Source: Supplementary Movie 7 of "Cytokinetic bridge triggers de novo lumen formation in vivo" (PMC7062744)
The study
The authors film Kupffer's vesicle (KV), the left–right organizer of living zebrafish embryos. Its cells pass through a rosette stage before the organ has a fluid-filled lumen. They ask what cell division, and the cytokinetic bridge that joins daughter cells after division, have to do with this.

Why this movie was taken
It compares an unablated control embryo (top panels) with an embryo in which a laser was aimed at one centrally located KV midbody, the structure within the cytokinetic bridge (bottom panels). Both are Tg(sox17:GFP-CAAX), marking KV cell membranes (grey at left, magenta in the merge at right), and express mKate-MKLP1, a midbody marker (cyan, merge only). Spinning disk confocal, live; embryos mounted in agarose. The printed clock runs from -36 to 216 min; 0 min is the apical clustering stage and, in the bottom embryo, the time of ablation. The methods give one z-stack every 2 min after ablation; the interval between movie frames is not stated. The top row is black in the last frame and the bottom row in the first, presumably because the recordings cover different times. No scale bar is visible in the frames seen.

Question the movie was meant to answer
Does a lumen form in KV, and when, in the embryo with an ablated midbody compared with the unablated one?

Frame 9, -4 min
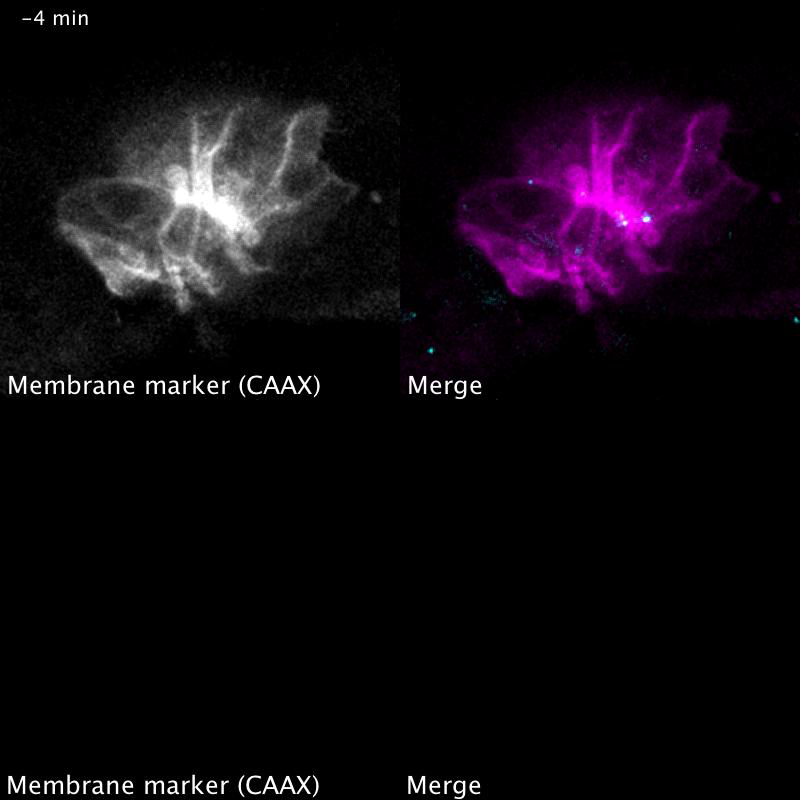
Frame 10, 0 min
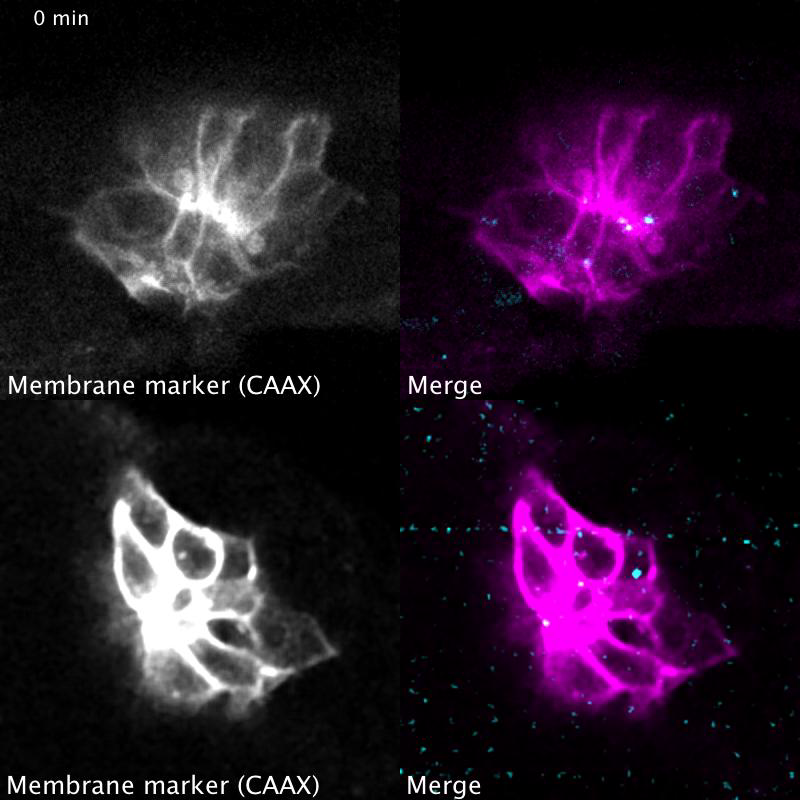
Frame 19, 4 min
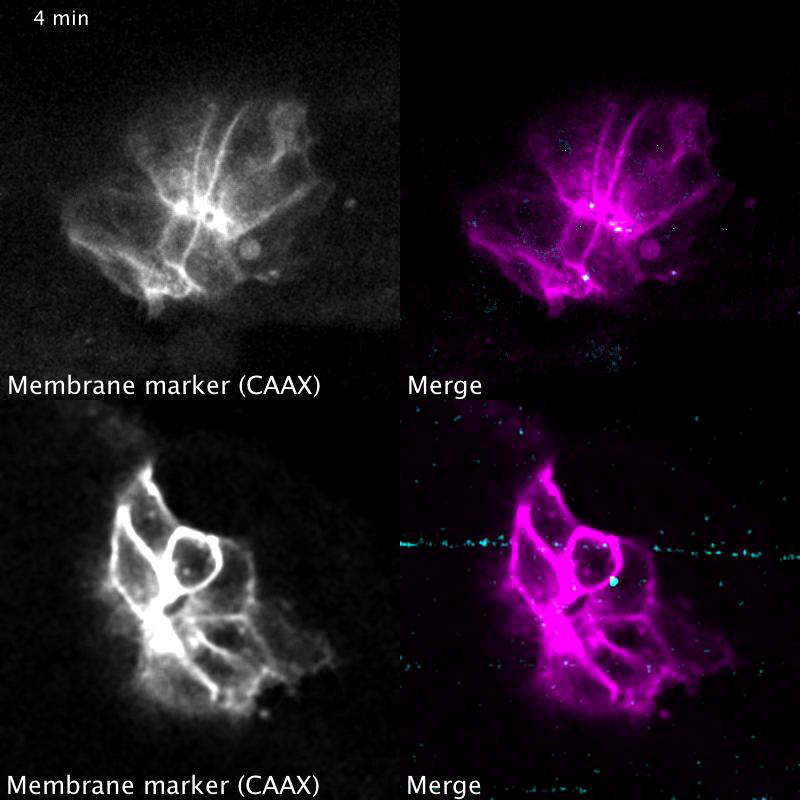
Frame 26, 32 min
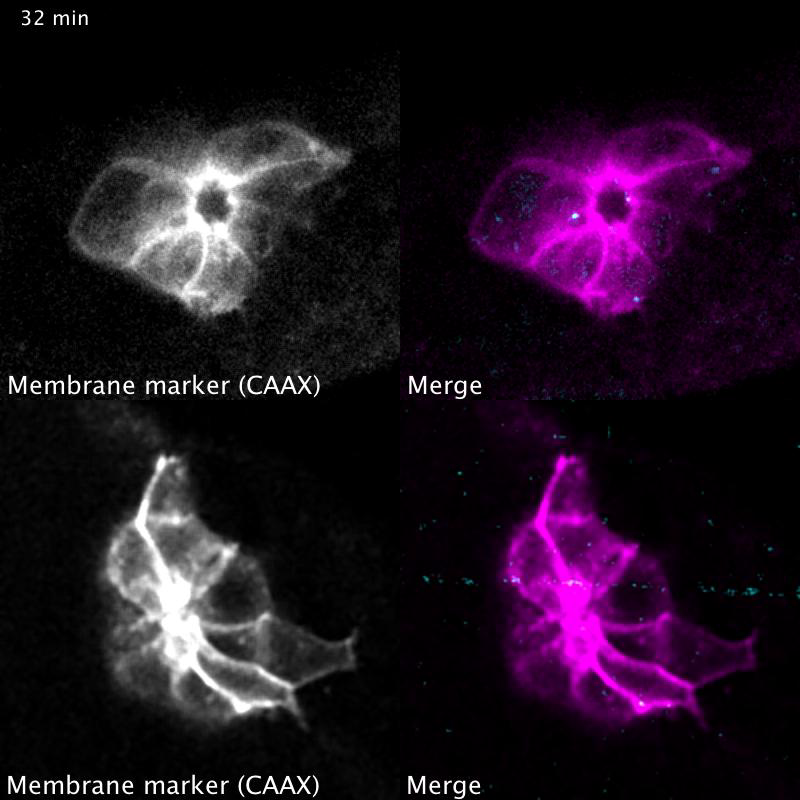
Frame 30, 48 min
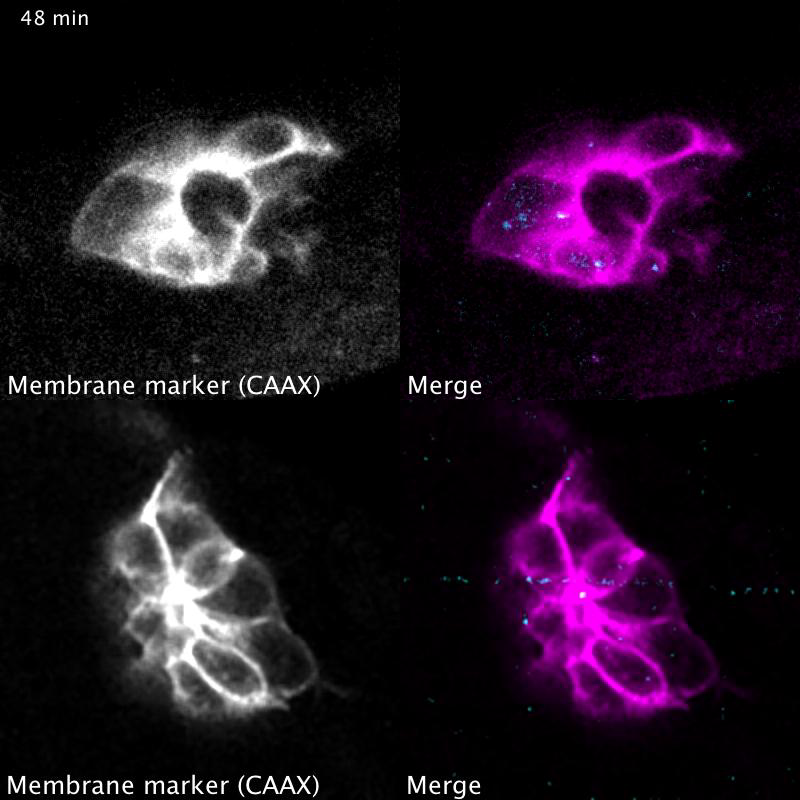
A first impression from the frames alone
A gap present before the shot closes within about 16 min and might be an early lumen that collapsed. Seen: a small membrane-rimmed dark gap exists before ablation, is clear just after it, becomes a sliver at 4-12 min and is essentially closed by 16 min, beside the shot site. Inference: if this was fluid space, the laser may have breached or depressurized an existing lumen, so the later failure would be one of reopening or resealing rather than initiation. It could equally be a thin slice through a cell. This alternative changes what the experiment tests.

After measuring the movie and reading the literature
Gap beside laser shot closes; lumen unproven
In the single ablated embryo shown, a small membrane-rimmed gap present before the laser shot narrowed and was gone from view within about 16 minutes, but whether it was a fluid space, a cell slice or a cleft, and whether the laser closed it, cannot be tested in this movie.

The tests that would settle this cannot be run: there is no z-stack, apical marker or fluid dye for this embryo, no second ablation movie, and one pre-shot image. What follows rests on one gap in one embryo, out of seven in the paper's group.

Seen: a gap exists before the shot, a basin of 481 pixels beside the rosette's bright centre. Its rim saturates in 12 of 12 in-plane directions, and the less saturated Fig. 4b shows the same rimmed oval. Frames 10-13 are one held image, so its history is unknown.

The frames right after the shot mislead. A bleached ellipse, 1,330 pixels below 30% of the earlier signal, engulfs the gap and its rim, while distant tissue keeps 94%. The gap's sudden darkness, and its first apparent shrinkage, are bleaching and recovery. In recovered frames it is about its earlier size: 537, 497 and 455 pixels. It then narrows to 326 at 4 min and 216-231 at 8-12 min, with no closed basin at 16 min. So it closes in the displayed plane, without an immediate deflation.

Was it fluid? I could not tell. Its interior is as bright as nearby cells, but so is the control's young lumen at 16-20 min (134-136). The rimless east side after the shot first seemed to favour a cell slice; the complete rim before the shot removes that argument. Enclosure does not prove a lumen either: small enclosed patches recur in this embryo's core at 44-64 min.

Did the laser close it? Untested. One rimmed gap in unablated Movie 6 was present at 48-52 min and gone from that place at 54 min, in one of two other movies opened. A laser is therefore not required for such a gap to leave the plane. That gap could itself be a young lumen, since Fig. 3b marks lumen from 38 min.

The paper pictures the gap without marking it, stages the embryo as pre-lumen and scores no lumen. Fig. 4e shows a control-shot group with lumen area at time 0 whose mean dips and then grows. Staging is a fair concern, but shooting near a lumen need not abolish it; these are averages over different embryos.

My weighting, by inference: ordinary slice or cleft about 60%, early fluid space about 30%, with laser-caused closure about 20%. The nearest opened paper besides the source, PMC12148018, ablates whole mitotic cells and gets smaller lumens; the passages read report no collapsed early lumen.

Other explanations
1. Early fluid space: about 30%; breached and closed by the laser: about 20%. FOR: in 1 of 1 embryo, interior and depth (137, 116) resemble the control's young lumen at 16-20 min (134-136, 80-98, 293-504 px); closed rim before the shot; central; inside the bleached zone; closes while the control's opens. AGAINST: area not reduced in the first frames after the shot; authors score 0 um2 at the end and the group's mean lumen area is about 0 at time 0; closing has no unshot comparison in the same embryo.
2. Purely bleaching, no gap: about 3%. The gap exists before the shot and in recovered frames.
3. Focus or z shift as sole cause: about 7%. Frame 17-to-18 change is large (12.5); the later stepwise narrowing argues against it, but without z it stays open.

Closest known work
Nearest opened: PMC7062744 (source). Same embryo and gap pictured; what is left as new is only the remark that the gap pre-dates the shot and closes, plus the untested lumen reading.
PMC12148018 (passages opened): 355 nm ablation of mitotic KV cells before lumen opening gives smaller lumens and extrusion of ablated cells. Same organ, line and laser type; no pre-existing gap or collapse in passages read.
PMC10212091 (passages opened): single or several rosettes resolve into one; same stage, the search for ablation gave no ablation passage.
PMC5800858 (passages searched): KV mechanics; its one laser passage is about relaxation time, not puncture.
PMC5542556 (abstract only): Claudin5a seals KV and is needed for inflation; genetic, not laser.
PMC6773445 (abstract only): pressure drives ear vesicle growth; different organ.
No report of laser collapse of a nascent KV lumen surfaced (titles and abstracts only).

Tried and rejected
Interior brightness as a test for fluid: fails its positive control, as the control's young lumen is equally bright (134-136) and only the larger lumen is dark (51 at 32 min).
One-sided rim as evidence for a cell slice (my earlier argument): withdrawn, since the rim was complete before the shot and bleached by it.
Recovery of interior signal as proof of a cell: rejected, out-of-focus light would recover too.
In-plane isolation as a test for a lumen: also fails, since the control's real lumens are isolated only to thresholds 140-220 and the Movie 6 gap to 160-240. The control rows of a check are void (coding error; redone).
Fixed thresholds after 4 min: rejected, they picked up other cells. Basin tracking finds the control lumen in frames 22-26 but misses it when large, and misses the small frame 19-21 gaps at its size cut-off. Similar enclosed basins also recur in the ablated core at 44-64 min (frames 29, 31, 33, 34: 105-166 px, interior 170-189), so an enclosed dark patch is not specific to the pre-shot state.

